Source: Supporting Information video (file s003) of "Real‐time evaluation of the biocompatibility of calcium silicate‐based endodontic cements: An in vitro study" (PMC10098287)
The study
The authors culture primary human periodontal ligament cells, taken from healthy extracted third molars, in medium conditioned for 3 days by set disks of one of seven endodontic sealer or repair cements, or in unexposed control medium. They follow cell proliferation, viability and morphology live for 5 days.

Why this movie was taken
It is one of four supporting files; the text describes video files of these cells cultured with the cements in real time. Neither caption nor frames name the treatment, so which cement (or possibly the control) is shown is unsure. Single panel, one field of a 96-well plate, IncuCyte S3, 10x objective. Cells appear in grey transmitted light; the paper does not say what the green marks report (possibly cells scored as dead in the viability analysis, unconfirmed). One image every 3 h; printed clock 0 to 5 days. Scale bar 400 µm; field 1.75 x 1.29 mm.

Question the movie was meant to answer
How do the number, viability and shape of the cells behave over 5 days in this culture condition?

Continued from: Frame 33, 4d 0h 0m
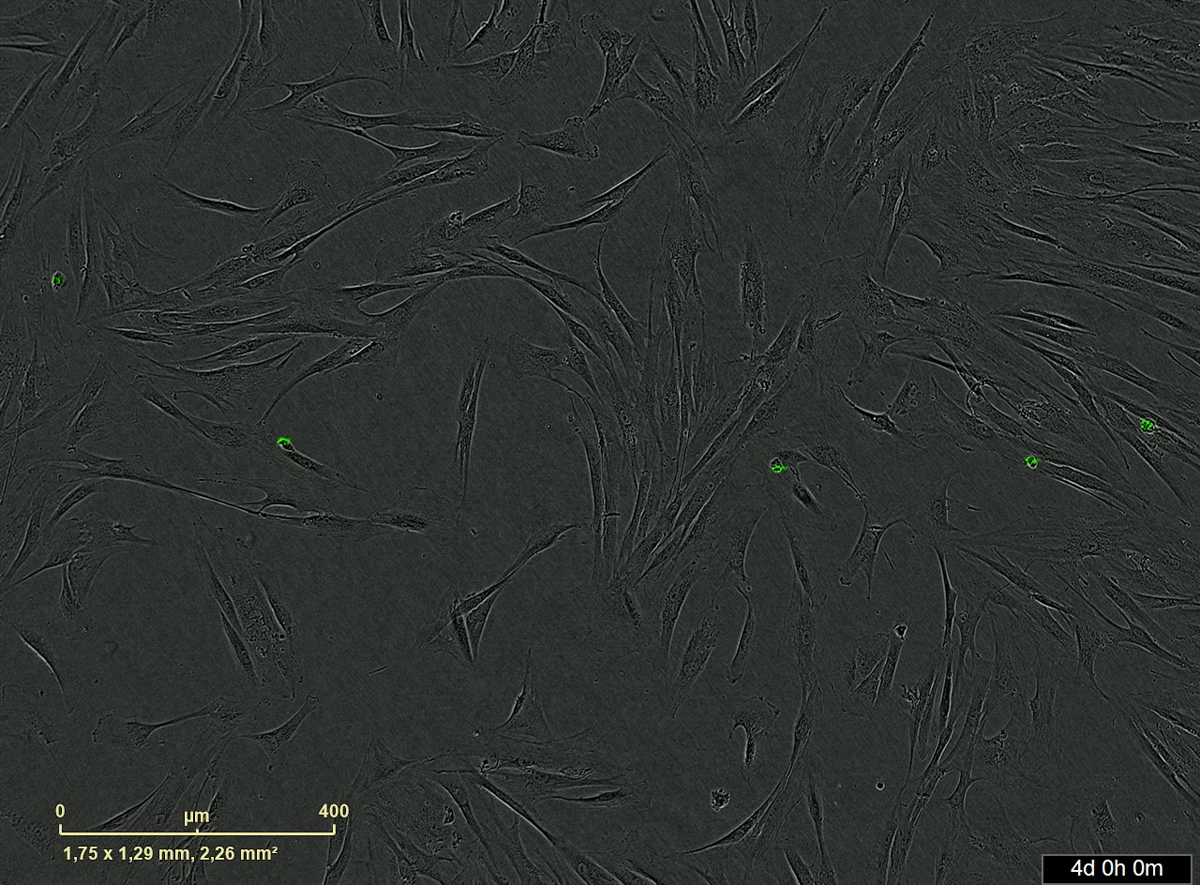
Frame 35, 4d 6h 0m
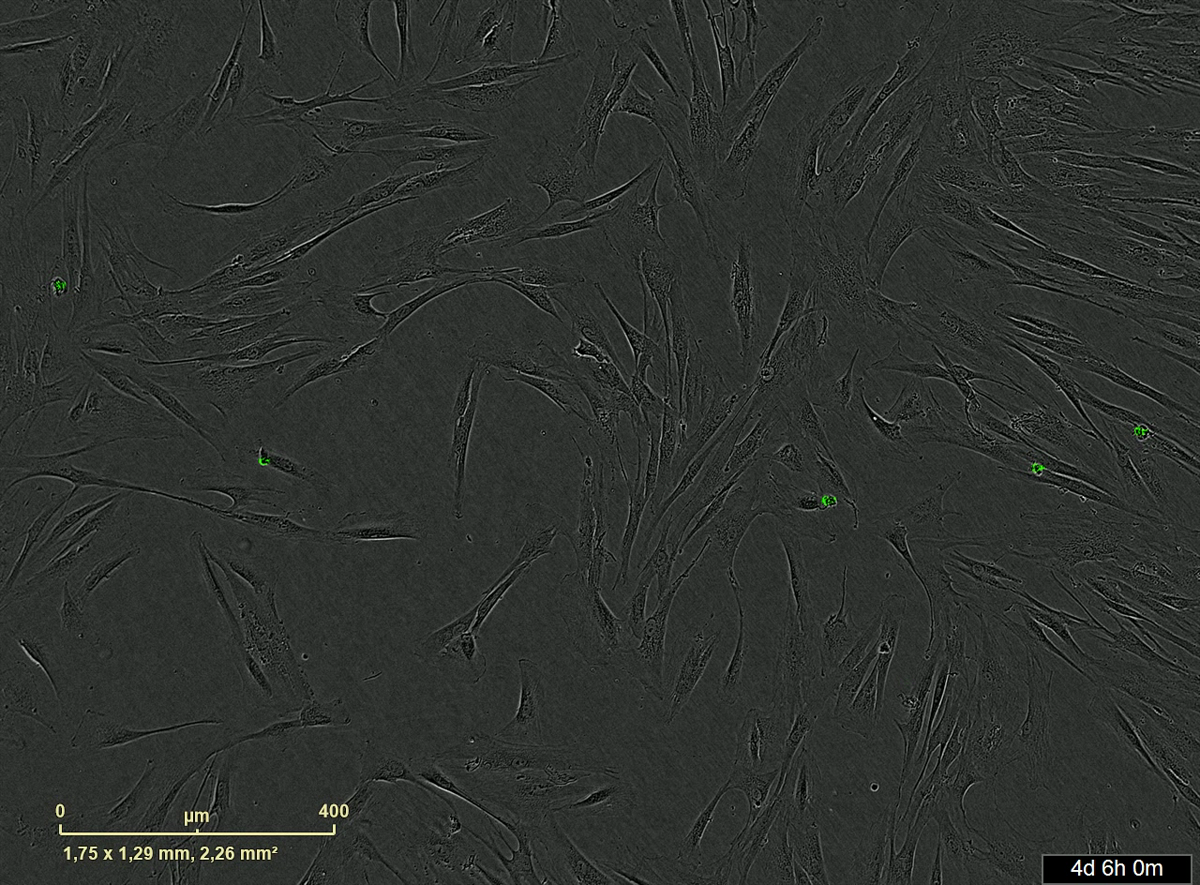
The periodontal ligament cells are again loosening the central links they had just rebuilt, while another compact cell apparently recovers. The upper-centre arc thins where it meets the central bundle by 4d 3h and parts by 4d 6h, leaving a bright, ruffled, unmarked mass on the bundle's flank. Recoil after adhesion failure probably produced it, but early injury or preparation for division is possible.

Right of centre, a branched cell moves away from its slender neighbour, drawing out a long, thin tether by 4d 3h that has gone by 4d 6h, as expected when migration outpulls a narrow contact.

The round, granular lower-centre cell is gone by 4d 3h, and a single slender, unmarked cell lies in its place; re-spreading fits best, since no second daughter is seen, though detachment and replacement by a neighbour is possible.

The marked junction body moves about 90 µm away from the central stream, mostly after 4d 3h, and stays beside the same dark, short cell, supporting passive carriage. The same five marks persist, and density changes little.

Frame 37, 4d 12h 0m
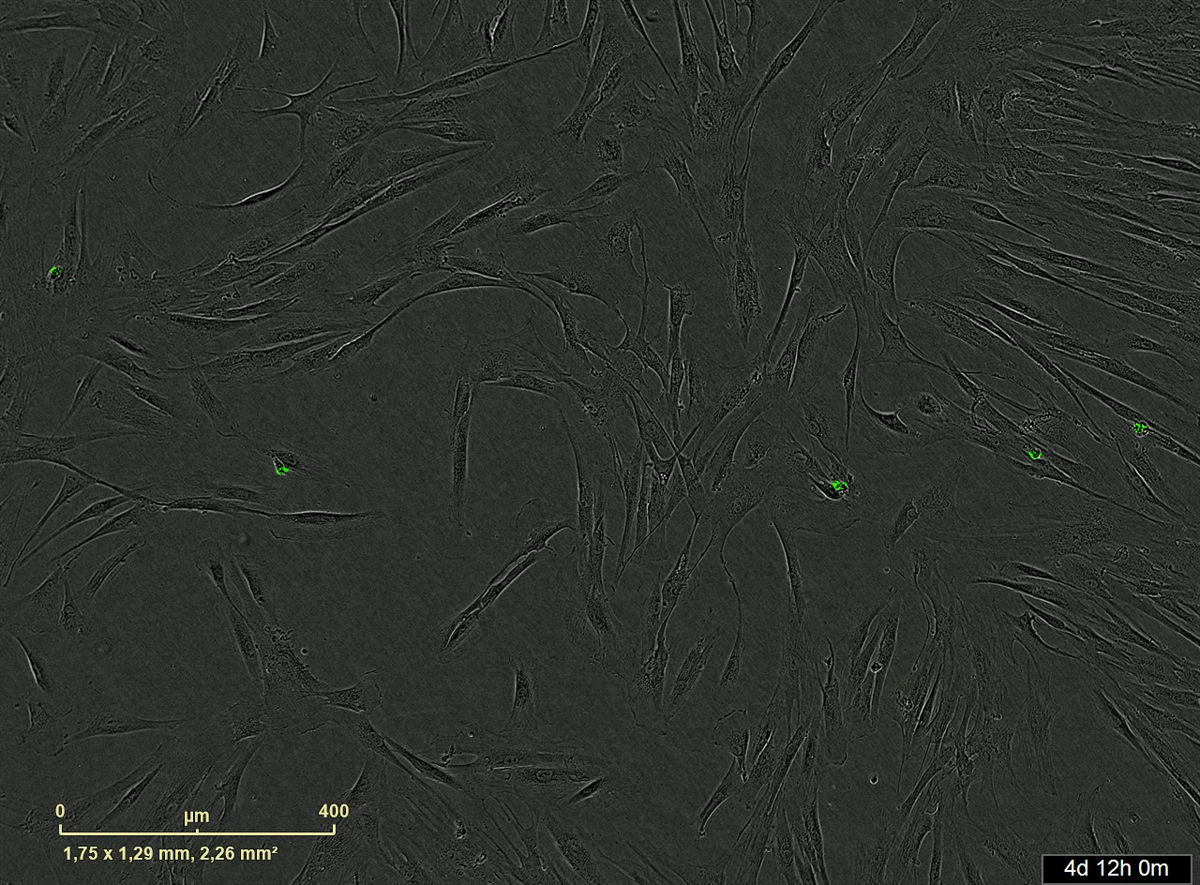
The periodontal ligament cells re-form the upper-centre link and extend a new one right of centre. The bright, ruffled mass on the central bundle's flank is gone by 4d 9h without gaining the mark, and elongated cells again carry the arc into the bundle by 4d 12h; this favours recoil followed by re-spreading over injury. Inside the bundle, some cells now cross in an X, so alignment there is locally weaker.

Right of centre, a short spindle lengthens steadily and by 4d 12h reaches the cells above as a long, thin strand, probably as protrusion at its tips finds new adhesions. Below it, a cell loses its long tail and becomes compact by 4d 9h, then flattens again, as rear retraction during migration would produce. Nearby, a flat cell narrows, then becomes round and granular, still unmarked; mitosis or early injury are possible.

Two marked bodies shift about 20–35 µm with adjacent dark cells, consistent with carriage. The same five marks persist, and density changes little.

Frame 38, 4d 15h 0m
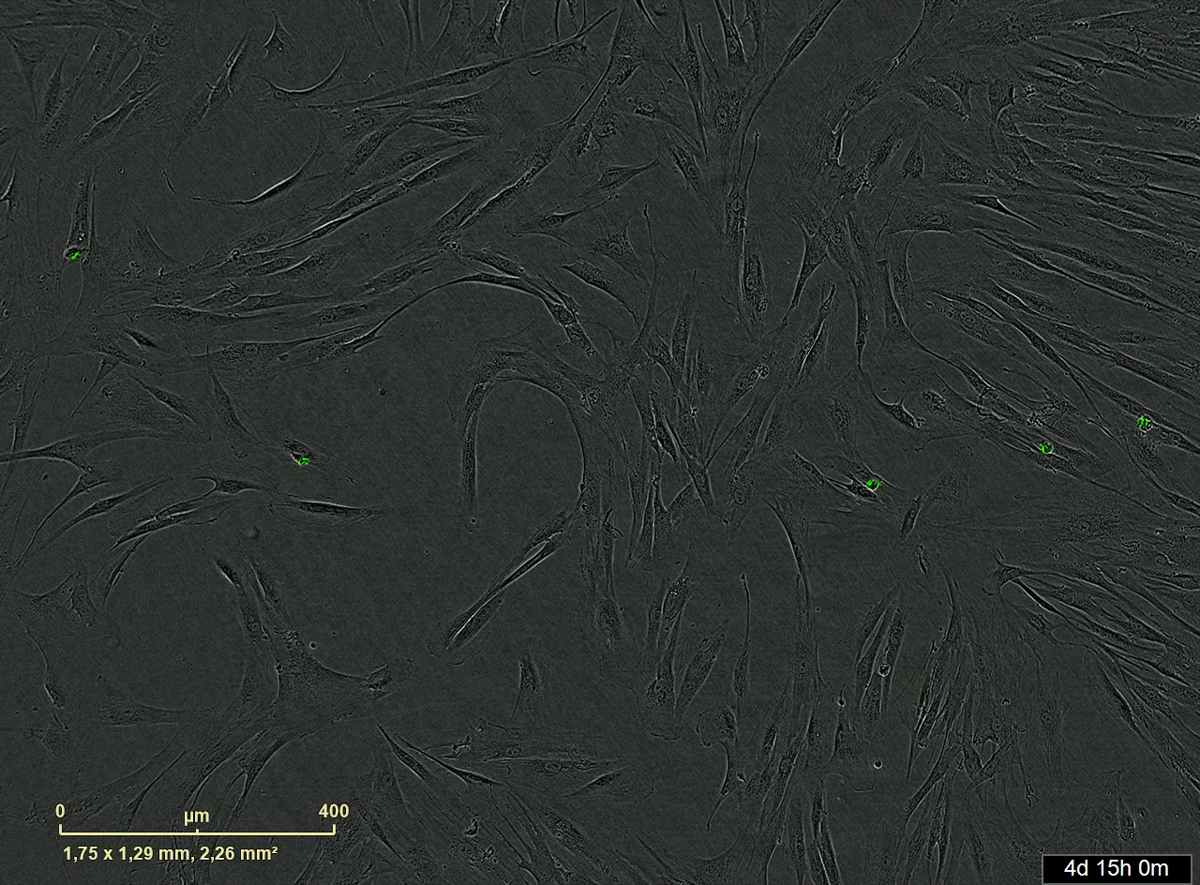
The periodontal ligament cells tighten several central contacts while one strand right of centre shortens. The cells around the central gap now form a smooth, horseshoe-shaped arch, as expected when contractile cells pull between anchored flanks. Above it, cells join end to end into a longer diagonal chain.

The strand that had just reached the cells above draws up its lower tail, and its cell body shifts toward them. Firmer adhesion at the upper end with rear retraction probably explains this. Near the top left, a branched cell withdraws its arms and becomes a thin crescent. Upper right of centre, another cell retracts into a ruffled, unmarked mass; recoil or early injury are possible.

The round, granular cell remains single and becomes more oval, so mitosis looks less likely, though injury is unproven. The junction body moves about 40 µm with an elongating, unmarked cell, again suggesting carriage. The same five marks persist, and density changes little.

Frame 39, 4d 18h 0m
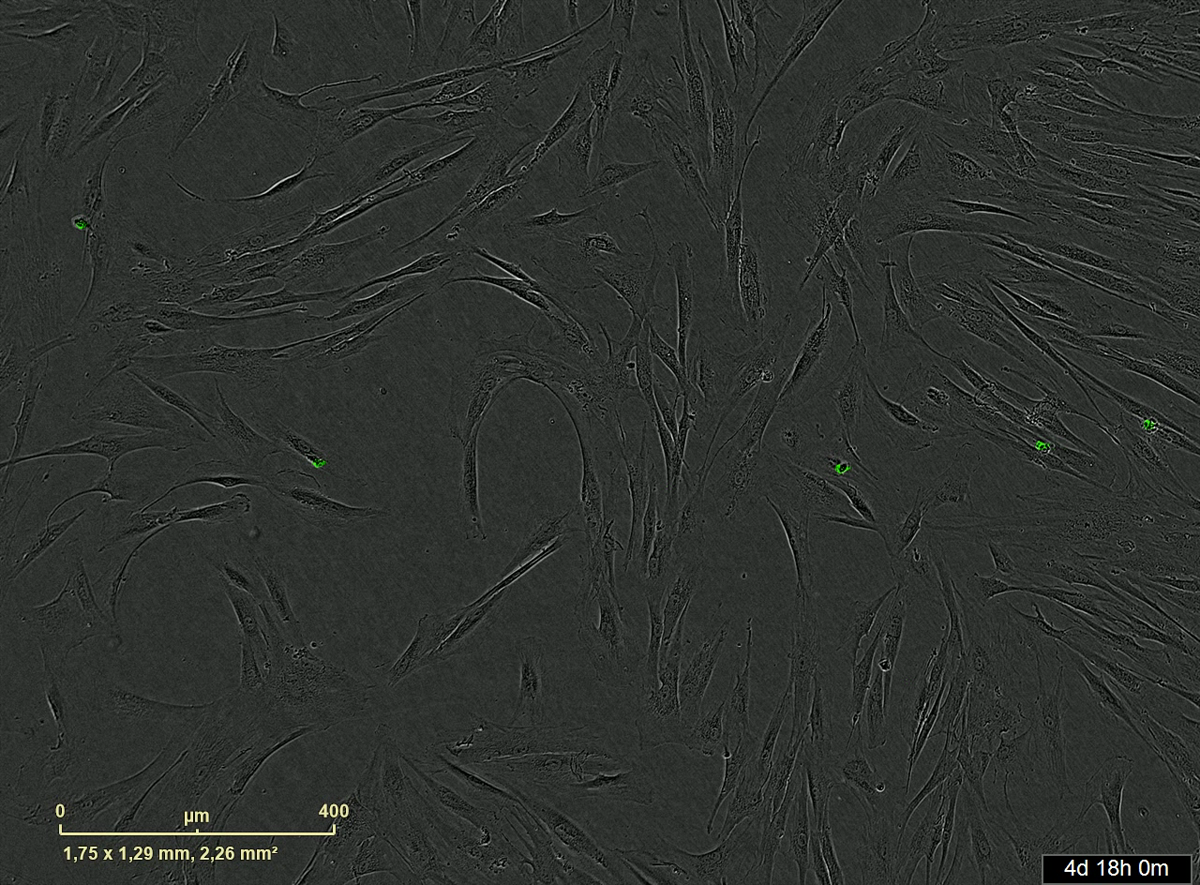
The periodontal ligament cells keep the horseshoe arch but lose its neighbouring link, so tension holds in one path while another gives way. The upper-centre arc parts from the left-hand streams, probably because contraction overcame a narrow adhesion. Within the central bundle, the X-shaped crossing has largely resolved into upright, slender cells, and one projects upward with a blunt front; contact guidance has probably restored their alignment. Right of the bundle, a spindle becomes longer and smoother. In the lower left, cells join into a long concave arc, while the nearby broad cell flattens and withdraws its tapered arm.

The junction body moves about 50 µm and separates from the dark cell that had accompanied it, so carriage by that one cell no longer explains its position; another neighbour may be pulling it. The far-left body shifts about 45 µm along an elongating, unmarked cell.

Compact, unmarked cells appear in the upper centre and beside the junction, with fates unknown. The same five marks persist, and density changes little.

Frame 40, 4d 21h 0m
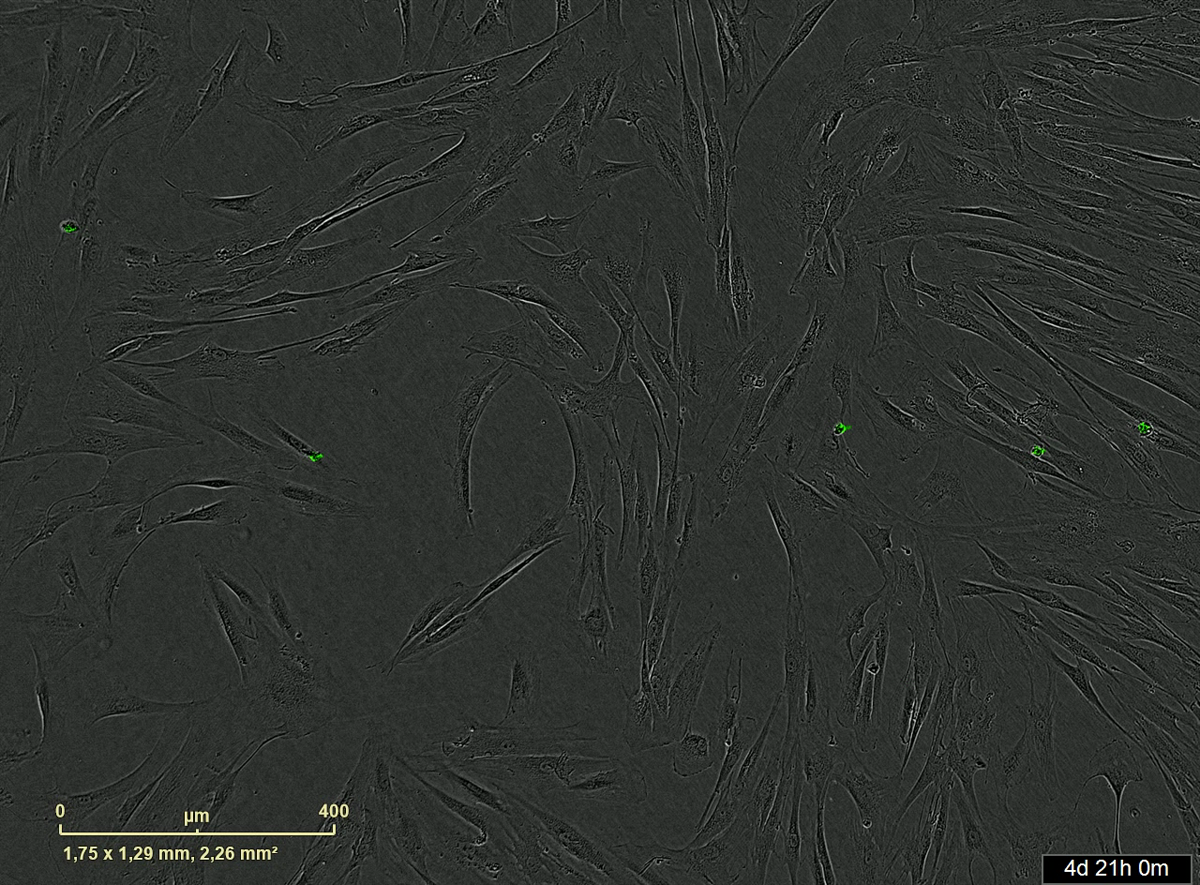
The periodontal ligament cells are rerouting the horseshoe arch: its crown thins to a narrow strand and the left flank tapers into a separate-looking crescent, while a web-like cell with concave edges ties the right shoulder into the central bundle. Probably tension has shifted toward that broader attachment. The blunt front projecting from the bundle has withdrawn, and cells there splay and cross again, so the alignment I described was brief. Near the top left, the thin crescent cell draws in its long tail and becomes a short, angular cell.

The compact upper-centre cell is replaced by a flatter, branched, unmarked one, favouring re-spreading over injury; the compact cell beside the junction persists unmarked.

The junction body moves about 60 µm up to the tail of an unmarked oval cell, supporting my guess that another neighbour pulls it. The same five marks persist, and density changes little.

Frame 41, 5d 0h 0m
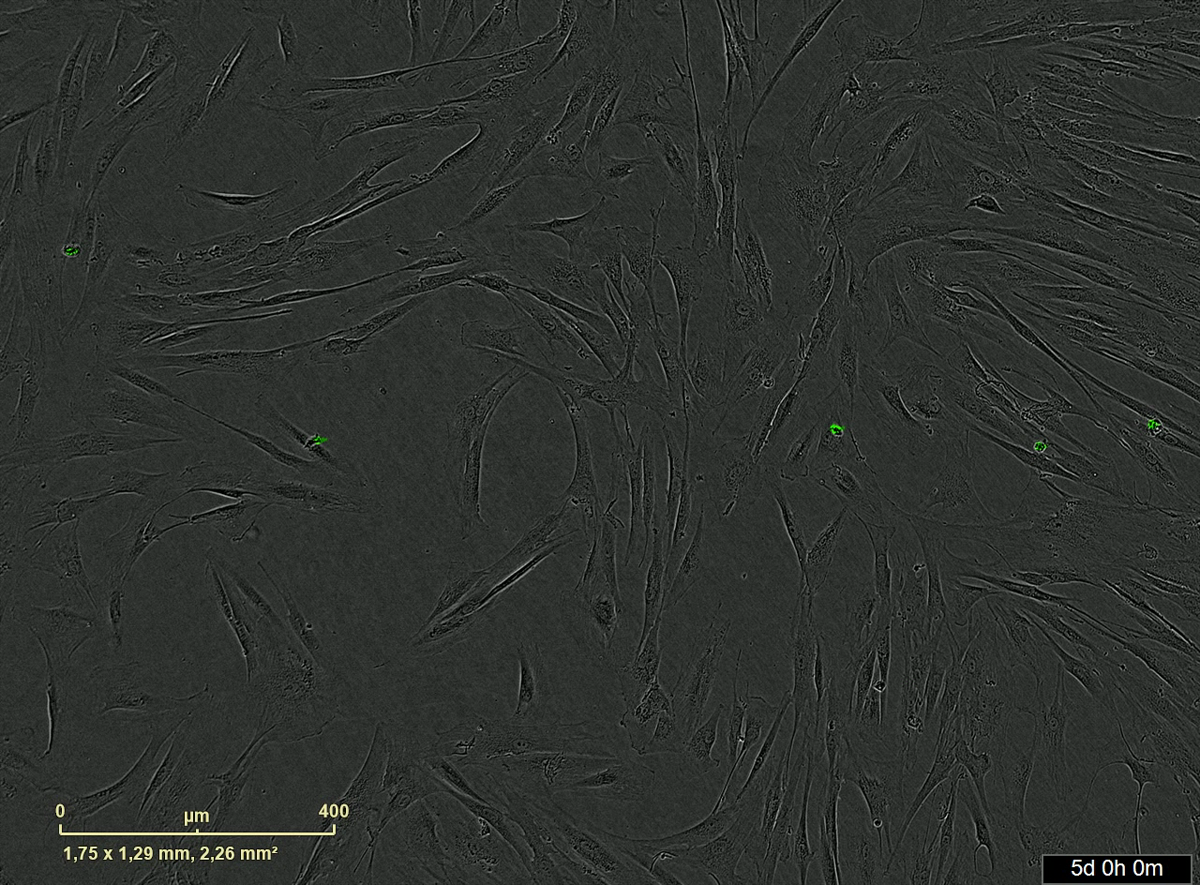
The periodontal ligament cells end the recording still trading contacts. Several cells again carry the upper-centre arc from the left-hand streams into the central bundle, probably as protrusions re-adhere and take up tension. Right of the bundle, the spindle lengthens and meets the cells above. Beside the junction, the compact cell has become a small spindle without gaining the mark, so it recovered. A slender upper-right cell shortens into a compact, angular, unmarked body, as retraction would produce, and a ruffled, unmarked cell appears at the bundle's foot; their fates are beyond the record.

The junction body slips about 20 µm sideways off the tail of the oval cell, which moves up and away, so pulling by that cell is not supported here. The far-left body moves about 35 µm.

Over five days, the cells stayed mostly spread and motile, with division-like events; the area they cover roughly doubled, mostly by about 3d 9h, without confluence. Five marks remain; if they report death, it stayed scattered. This suggests tolerance with continued growth, but an unidentified treatment and no control comparison prevent attributing either to a cement.

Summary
Periodontal ligament cells grip their substrate through integrins and pull with actin cables, which stretches them into spindles and lets them crawl. At 0d they were sparse and mostly spread, with wide bare areas. During the first two days, rounded cells or pairs were followed by slender, separating cells within hours, which fits mitosis. Touching cells also aligned into streams, probably by contact guidance, as neighbouring fibroblasts in culture commonly do (PMC7719137). By 2d 12h these streams formed a branched network. From then until 5d, links repeatedly parted and re-formed, often within 3–6 h, as contraction apparently overcame some adhesions and protrusion rebuilt others. Density changed little from frame to frame, but the area covered by cells roughly doubled over the movie, with most of the rise by about 3d 9h. Both halves of the field gained by a similar factor; the right ended densely aligned because it began denser, while gaps remained on the left. Marked bodies increased from one at 0d to four by 2d 12h and five by 3d 6h, then stayed at five.

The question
The movie answers this partly. Cell coverage rose about twofold without confluence. Division-like sequences (1d 6h to 1d 21h) suggest proliferation contributed, although migration into the field and cell spreading could too. Shape is answered most clearly: most cells stayed spread spindles and became more aligned. Viability appears high, since at most five bodies were marked at once and their neighbours stayed attached and motile. The mark's meaning is not stated, but in two companion recordings of the same study it accumulates on roughly 90–115 rounded, shrunken bodies while spread cells are lost, so it very probably reports death. A third companion stays nearly unmarked and also fills in, so this well behaves like the tolerated condition rather than the toxic ones. Detached cells could still be missed. None of the recordings names its treatment, so the movie cannot tell whether the medium slowed, helped or did not affect growth.

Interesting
1. Marked bodies persisted for days and moved tens of micrometres, up to about 75 µm in 3 h, often with unmarked cells. Neighbours may drag adherent remains without clearing them. Persistence is clear; dragging is likely but not proven, since one body separated from its companion and at 5d slipped off the cell thought to pull it. Test: track labelled dead cells beside membrane-labelled neighbours at minute intervals, with and without myosin inhibition.

2. Compact or granular cells often gave way to spread, unmarked cells, yet some later gained the mark, after a delay that ranged from about 3 h to about a day. Compaction may therefore mix mitosis, recoil and injury. I am fairly confident it predicts death poorly; individual fates are less sure at 3 h sampling. Test: combine a chromatin reporter with caspase and membrane-integrity dyes.

3. Multicellular streams curved smoothly around gaps while their links were exchanged. This could reflect tension shared between anchored flanks, or alignment alone. The pattern is clear; the tension is inferred. Test: traction-force microscopy, laser cutting of links and contractility inhibition.

